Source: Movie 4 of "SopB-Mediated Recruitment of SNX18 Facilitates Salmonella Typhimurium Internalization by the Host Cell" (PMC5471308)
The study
The authors ask whether SNX18, a host sorting nexin protein with SH3, PX and BAR domains, has a role when the bacterium Salmonella Typhimurium invades cultured cells. They compare full-length SNX18 with altered versions, using live confocal imaging and counts of bacteria inside cells.

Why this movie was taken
It is one of a set of three comparing full-length SNX18, a version without its SH3 domain, and a phosphoinositide-binding mutant (R303Q). This one shows the version without SH3 (SNX18:ΔSH3). Live HEK293 cells, 16 h after transfection, express EGFP-tagged SNX18:ΔSH3 (green shows where this protein is). The bacteria express a red fluorescent protein (red). Single panel, confocal time-lapse, 0.3 min between frames; the printed clock runs from 0.0 to 2.7 min. The caption gives 1–5 min post infection, so clock zero may not be the start of infection. No scale bar in the frames shown.

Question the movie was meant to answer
Where is SNX18 without its SH3 domain before, during and after contact between a bacterium and the cell, does its distribution change, and what happens to the bacterium over this time?

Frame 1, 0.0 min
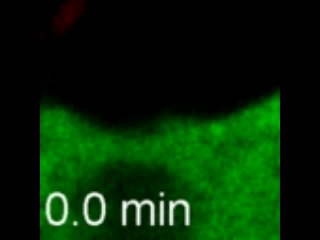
The host cell looks undisturbed in this plane: its EGFP-SNX18:ΔSH3 lies through the cytoplasm, and the *Salmonella* in view, one clear and another just entering the edge of the field, are well away from the cell margin. The protein gives a diffuse, slightly mottled signal that fades out at the margin without a continuous bright rim, so most of it appears cytosolic rather than held at the plasma membrane. The large dim area deeper in the cell is probably the nucleus, which excludes the protein, though a big vacuole would look similar. The bacteria are faint, perhaps because they lie partly out of the confocal plane, and contact above or below this plane cannot be excluded.

From other work, *Salmonella* swims to a host cell, docks and injects type III effectors. SopE and SopE2 activate Rac1 and Cdc42 to drive actin ruffling, while SopB remodels phosphoinositides [PMC7224572], and together they promote uptake into a vacuole. SNX18's PX-BAR unit binds phosphoinositides and curved membrane; its SH3 domain binds dynamin-2 [PMC5891424], and SNX18 is found in complex with N-WASP and dynamin at the cell surface [PMC2966440]. This mutant therefore asks whether lipid binding alone can bring SNX18 to the entry site, and whether uptake can proceed when SH3 partners cannot be recruited by this copy. HEK293 cells probably retain endogenous SNX18, which could mask a loss of function.

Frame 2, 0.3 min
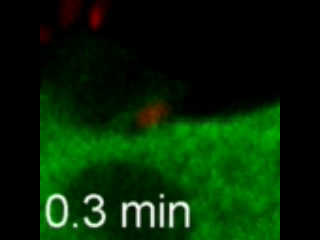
A *Salmonella* has now reached the host cell margin, and the cell seems to be pushing thin membrane folds out around it. The bacterium sits in the notch of the cell edge, while faint EGFP-SNX18:ΔSH3 extends beyond the old boundary, beside the bacterium and well out into what was empty medium. A darker pocket remains between this veil and the cell body, as expected if a ruffle arches over trapped medium. Such folds are probably driven by effector-activated Rac1 and Cdc42; their dimness fits a thin layer of cytoplasm. Eighteen seconds is fast for a ruffle this broad, so it may have begun out of plane, and a focus shift could have revealed it.

SNX18:ΔSH3 overlaps the bacterium slightly but forms no bright ring or patch there, so nothing yet shows recruitment above the cytosolic level. Contact is clear; internalization is not. Other bacteria remain in the medium.

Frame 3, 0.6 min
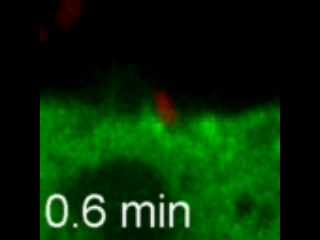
The host cell is now holding the *Salmonella* by one pole, while cytoplasm fills in the margin beside it. The bacterium, probably the same one, has turned more upright: its inner end sits in a shallow notch and its outer end still projects into the medium, so it is docked and not engulfed. The broad veil has shrunk to a faint tuft and the dark pocket behind it has largely filled. A ruffle folding back or merging with the cell body would do this within 18 seconds, though the focus shift raised earlier could contribute.

EGFP-SNX18:ΔSH3 is now brighter against the bacterium's inner flank, the first hint of local enrichment. PX-BAR binding to phosphoinositide-rich, curved membrane could hold it there without SH3 partners. However, a similar bright patch lies along the margin away from the bacterium, so stacked folds or thicker cytoplasm explain both equally well. No coat surrounds the bacterium; whether the patch persists will be telling.

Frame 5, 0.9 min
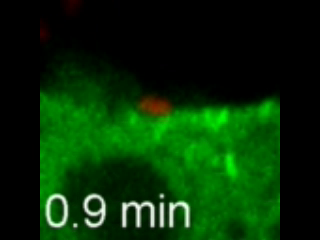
SNX18:ΔSH3 is now gathering into discrete structures, which suggests that part of the cytosolic pool has moved onto membrane. The patch along the margin away from the *Salmonella* has sharpened into a bright V, and a short rod has appeared deeper in the cytoplasm; both are about 2.4 times as bright as nearby cytoplasm. A weaker streak and a spot lie just beneath the bacterium. Such compact shapes make thicker cytoplasm alone a poorer explanation than at 0.6 min. PX-BAR binding to curved, phosphoinositide-rich membrane probably holds the protein there without its SH3 domain. The V could be folded ruffle, a forming macropinosome or a tubule. The rod may be different: a faint bacterial signal touches its margin-facing end, so it could be membrane beside another *Salmonella* lying mostly out of the plane.

The brightest structures lie away from the docked bacterium, so gathering is not confined to its contact site, and no coat surrounds it. This bacterium has tipped to lie lengthwise along the margin, its outer side still uncovered: docked, not engulfed. The veil beside it has spread again, so its earlier shrinkage did not mark the end of ruffling.

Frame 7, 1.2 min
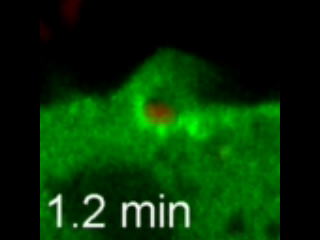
The host cell has raised a large ruffle over the *Salmonella*, which is now enclosed by cytoplasm on all sides in this plane. A dome of EGFP-SNX18:ΔSH3-filled cytoplasm rises well beyond the old margin where only a faint haze lay 18 seconds ago, while the earlier veil to one side has largely withdrawn. Effector-driven actin assembly probably powers this. A dark gap on the bacterium's outer side suggests a fluid-filled cup or young vacuole; one plane cannot show whether it has sealed.

SNX18:ΔSH3 now forms a bright, broken crescent along one end and the inner face of the bacterium, more than twice as bright as deeper cytoplasm, with a strong patch near its other end. The dome itself is no brighter than cytoplasm, so thickness alone explains this poorly; PX-BAR binding to the curved cup membrane, without SH3, fits better, though tightly packed folds could contribute. The V is no longer in place, so the strongest recruitment is now centred on the entry site. The deeper rod has shrunk to a weak spot that overlies a faint bacterial signal, which supports a second *Salmonella* there, in or near this plane, losing its SNX18:ΔSH3.

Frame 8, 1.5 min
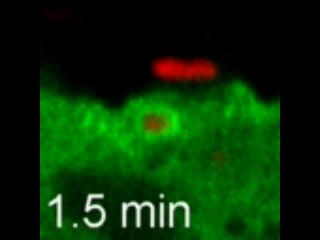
The host cell now appears to hold the *Salmonella* in a closed or nearly closed vacuole. EGFP-SNX18:ΔSH3 surrounds the bacterium in an uneven ring, about twice as bright as deeper cytoplasm, including the outer side where the dark gap lay, and the dome has sunk to a low hump. This looks like a cup closing as its ruffle subsides, though one plane cannot prove membrane scission. The bacterium's smaller, rounder profile probably reflects tilt or a shift in depth.

The ring is the clearest sign so far that recruitment does not need this copy's SH3 domain; PX-BAR binding to the curved membrane probably suffices, and in the companion movie the phosphoinositide-binding mutant R303Q forms no such ring. Streaks beside the ring under the margin are almost as bright, however, so recruitment extends beyond the vacuole or folds add to the signal. The brightest arc has moved to the opposite end and the neighbouring patch has gone, so the coat seems to remodel within 18 seconds, although rotation of the vacuole could contribute. At the site of the earlier rod the faint bacterial signal is now clearer and has no SNX18:ΔSH3 enrichment.

Another *Salmonella*, long and pinched in the middle, perhaps dividing, now lies just outside the margin. The cell has a new peak near one end of it, but no SNX18:ΔSH3 gathers against it yet.

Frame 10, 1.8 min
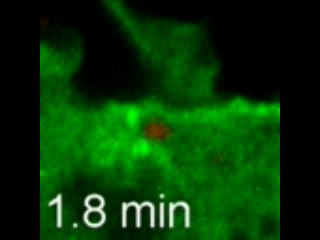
The host cell is ruffling again, and more strongly, so the sinking dome at 1.5 min was only a pause. A tall, dim sheet with a thin extension at one corner now stands where the other *Salmonella* lay outside the margin, and another lobe has swelled farther along the margin. Injected effectors probably still drive actin assembly across this surface, though such a rise within 18 seconds may partly be a fold swinging into the plane. That outside bacterium is no longer visible; it may have swum off or left the focal plane, and nothing shows it was engulfed.

The first *Salmonella* remains beneath the margin, no farther from it than before, with cytoplasm on all sides. Its SNX18:ΔSH3 ring has gone, leaving two bright patches beside it, one near the margin and one deeper. The coat therefore looks transient, perhaps breaking into tubules or moving onto neighbouring macropinosomes, although a different slice through the vacuole could also hide a ring. Away from the bacterium, a band along the cell margin is now nearly twice as bright as deeper cytoplasm. This need not be membrane binding, since the R303Q mutant shows a similar band in its own movie. The new sheet is dimmer than cytoplasm; it shows no recruitment, but a sheet thinner than the optical section would look dim even with some protein bound.

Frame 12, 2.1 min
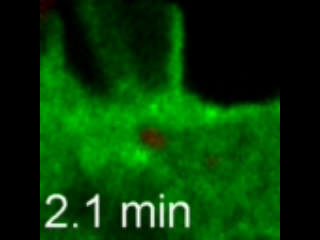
The host cell is burying the first *Salmonella* while its surface keeps ruffling. Cytoplasm has filled in at the base of the tall sheet, so the margin has moved outward about three times as far as the bacterium has shifted inward. Much of the added depth is therefore new cell edge rather than vacuole transport. The sheet's near side has become a tall, narrow wall, with a dim veil and a fainter slanting edge beyond it; these may be two sides of one fold or cup, or a fold turning edge-on to the confocal plane. The lobe farther along has also lengthened, beside another bacterium.

Around the first bacterium, EGFP-SNX18:ΔSH3 has declined further: the margin-side patch has gone, the deeper one is slightly dimmer, and no ring has returned. A thin dim zone on its outer side may be vacuole lumen. This second frame without a ring strengthens the case for transient recruitment, although sealing remains unproven and the probable nucleus has been receding from view, so the slice through the cell may be changing. Small bright spots persist in the thickened margin, perhaps on folds or macropinosomes. The wall is about 1.4 times as bright as the deeper cytoplasm, though no brighter than the thickened margin at its base. Such brightness in so thin a wall could mean modest recruitment to the ruffle, or a fold seen along its length.

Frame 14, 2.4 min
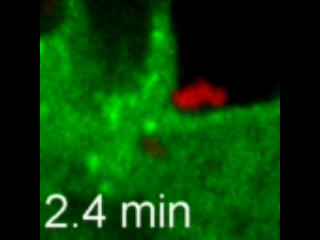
The host cell is pushing cytoplasm far beyond its old margin, and more *Salmonella* have arrived at the base of the ruffle. The lobe farther along has merged with the second edge of the ruffle, filling the dark gap between them, so two cytoplasm-filled walls now flank a dim interior and leave the field. The near wall has broadened and its inner base has filled, probably through continued actin assembly and merging folds, though a tilting sheet would also look wider. The newcomers form an irregular, kinked shape, probably two or more cells or one moving during the scan. One end touches the corner between ruffle and margin, while a dark gap separates part of the rest. In other work, ruffles act as obstacles at which swimming *Salmonella* stop and dock [PMC3406100], which could explain this position.

EGFP-SNX18:ΔSH3 has no patch against the newcomers, so contact this recent does not visibly recruit it. It now marks spots and a short streak within the ruffle and deeper cytoplasm, perhaps macropinosomes, tubules or folds. The first bacterium lies slightly deeper and is dimmer, probably leaving focus. Its deeper patch has gone, but a compact spot sits on its margin side, so recruitment nearby persists or recurs without a ring.

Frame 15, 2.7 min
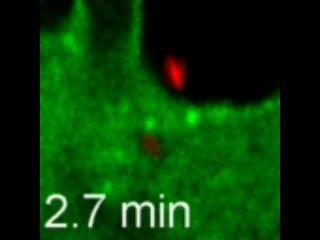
The host cell is reshaping its ruffle rather than clearly withdrawing it, while the first *Salmonella* stays inside. The near wall has thinned, dimmed and shifted toward the other wall, and its base has spread into a sloping margin, as if this fold were narrowing or tilting. Yet both walls still leave the field, cytoplasm on the far side remains well beyond the original margin, and the space between the walls is partly filling at its base. Any retraction is therefore local to the near wall.

Only one short *Salmonella* rod now lies just off the margin. It may be one of the newcomers that has let go, or a different cell; either way, no lasting attachment is visible in this plane. A bright SNX18:ΔSH3 spot sits beneath the stretch of membrane they had touched. Recruitment lagging contact could explain it, but a similar spot lay close by at 2.1 min, before they arrived, so a fold or macropinosome unrelated to them is at least as likely. The streak and spots in the near wall have gone, whereas the spot beside the first bacterium persists at the same brightness and moves with it, consistent with attachment to its vacuole. A thin dark rim there fits vacuole lumen. Overall, recruitment without SH3 appears possible, brief and patchy; sealing and the role of endogenous SNX18 remain untested here.

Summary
*Salmonella* docks on a host cell and injects effectors that, in other work, drive actin ruffling and phosphoinositide remodelling [PMC7224572], so that folds enclose it in a vacuole. SNX18's PX-BAR unit can sense such membrane. Before visible contact (0.0 min), SNX18:ΔSH3 was diffuse in the cytoplasm. A bacterium touched the margin at 0.3 min, beside a faint veil of cytoplasm. By 0.6–0.9 min the protein had gathered into patches near the docked bacterium and elsewhere in the cell. At 1.2 min a dome rose over the bacterium with a broken crescent of SNX18:ΔSH3 around it, and at 1.5 min an uneven ring, about twice as bright as deeper cytoplasm, enclosed it. The ring was gone by 1.8 min, leaving patches, then small spots, while the bacterium stayed inside and ended nearly one bacterial length deeper than at 1.2 min. Ruffling continued to 2.7 min: tall walls still left the field, and cytoplasm had advanced far beyond the original margin on one side.

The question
The movie answers partly. SNX18:ΔSH3 is mainly cytosolic before contact (0.0 min), weakly enriched beside the docked bacterium (0.6 min), concentrated around it during enclosure (1.2 and 1.5 min, the clearest frames), and reduced to adjacent patches or spots afterwards (1.8–2.7 min). Its distribution therefore changes briefly, and the bacterium goes from medium to apparently inside the cell. In the companion movies, full-length SNX18 forms a sharper coat, about four times as bright as its cytoplasm, while R303Q brightens broadly along the margin without a ring. Recruitment thus seems to need lipid binding more than this copy's SH3 domain, though perhaps less strongly without SH3. The comparison is weak: one or two entry events per version, different expression levels, and coarser timing here. Endogenous SNX18 could help recruit the mutant or support uptake. In other work on HEK cells, SNX18 without SH3 did not raise macropinosome number as the full-length protein did [PMC2966440], so being recruited need not mean being functional. One plane without a membrane marker cannot prove vacuole sealing or fully exclude folded cytoplasm.

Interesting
1. A faint second bacterial signal lies deeper in the cytoplasm from 0.9 to 2.1 min, and weakly at 2.7 min. At 0.9 min it touches the end of the bright SNX18:ΔSH3 rod, at 1.2 min it lies under a weaker spot, and from 1.5 min it has no enrichment. It may be a second invader, entering above or below the plane, that gained and lost SNX18:ΔSH3 as the first did. Low to moderate confidence: the signal is dim, and overlap through depth is possible. Z-stacks with antibody staining of external bacteria before permeabilization would tell.

2. By 2.1–2.7 min, tall walls flank a dim interior next to the entry site, after the first bacterium appears enclosed. The walls could be the sides of a macropinocytic cup, with ruffling outlasting uptake. The shape is clear; its meaning is moderately uncertain, since folds may tilt through the plane. Fluid-phase dextran, Lifeact and fast volumetric imaging would test this.

3. A compact SNX18:ΔSH3 spot sits beside the first bacterium at 2.4 and 2.7 min. It could be a vacuole-attached tubule or a neighbouring macropinosome. Low to moderate confidence from two frames. Faster imaging with a membrane dye and phosphoinositide probes, alongside the R303Q mutant, could distinguish them and test lipid dependence.

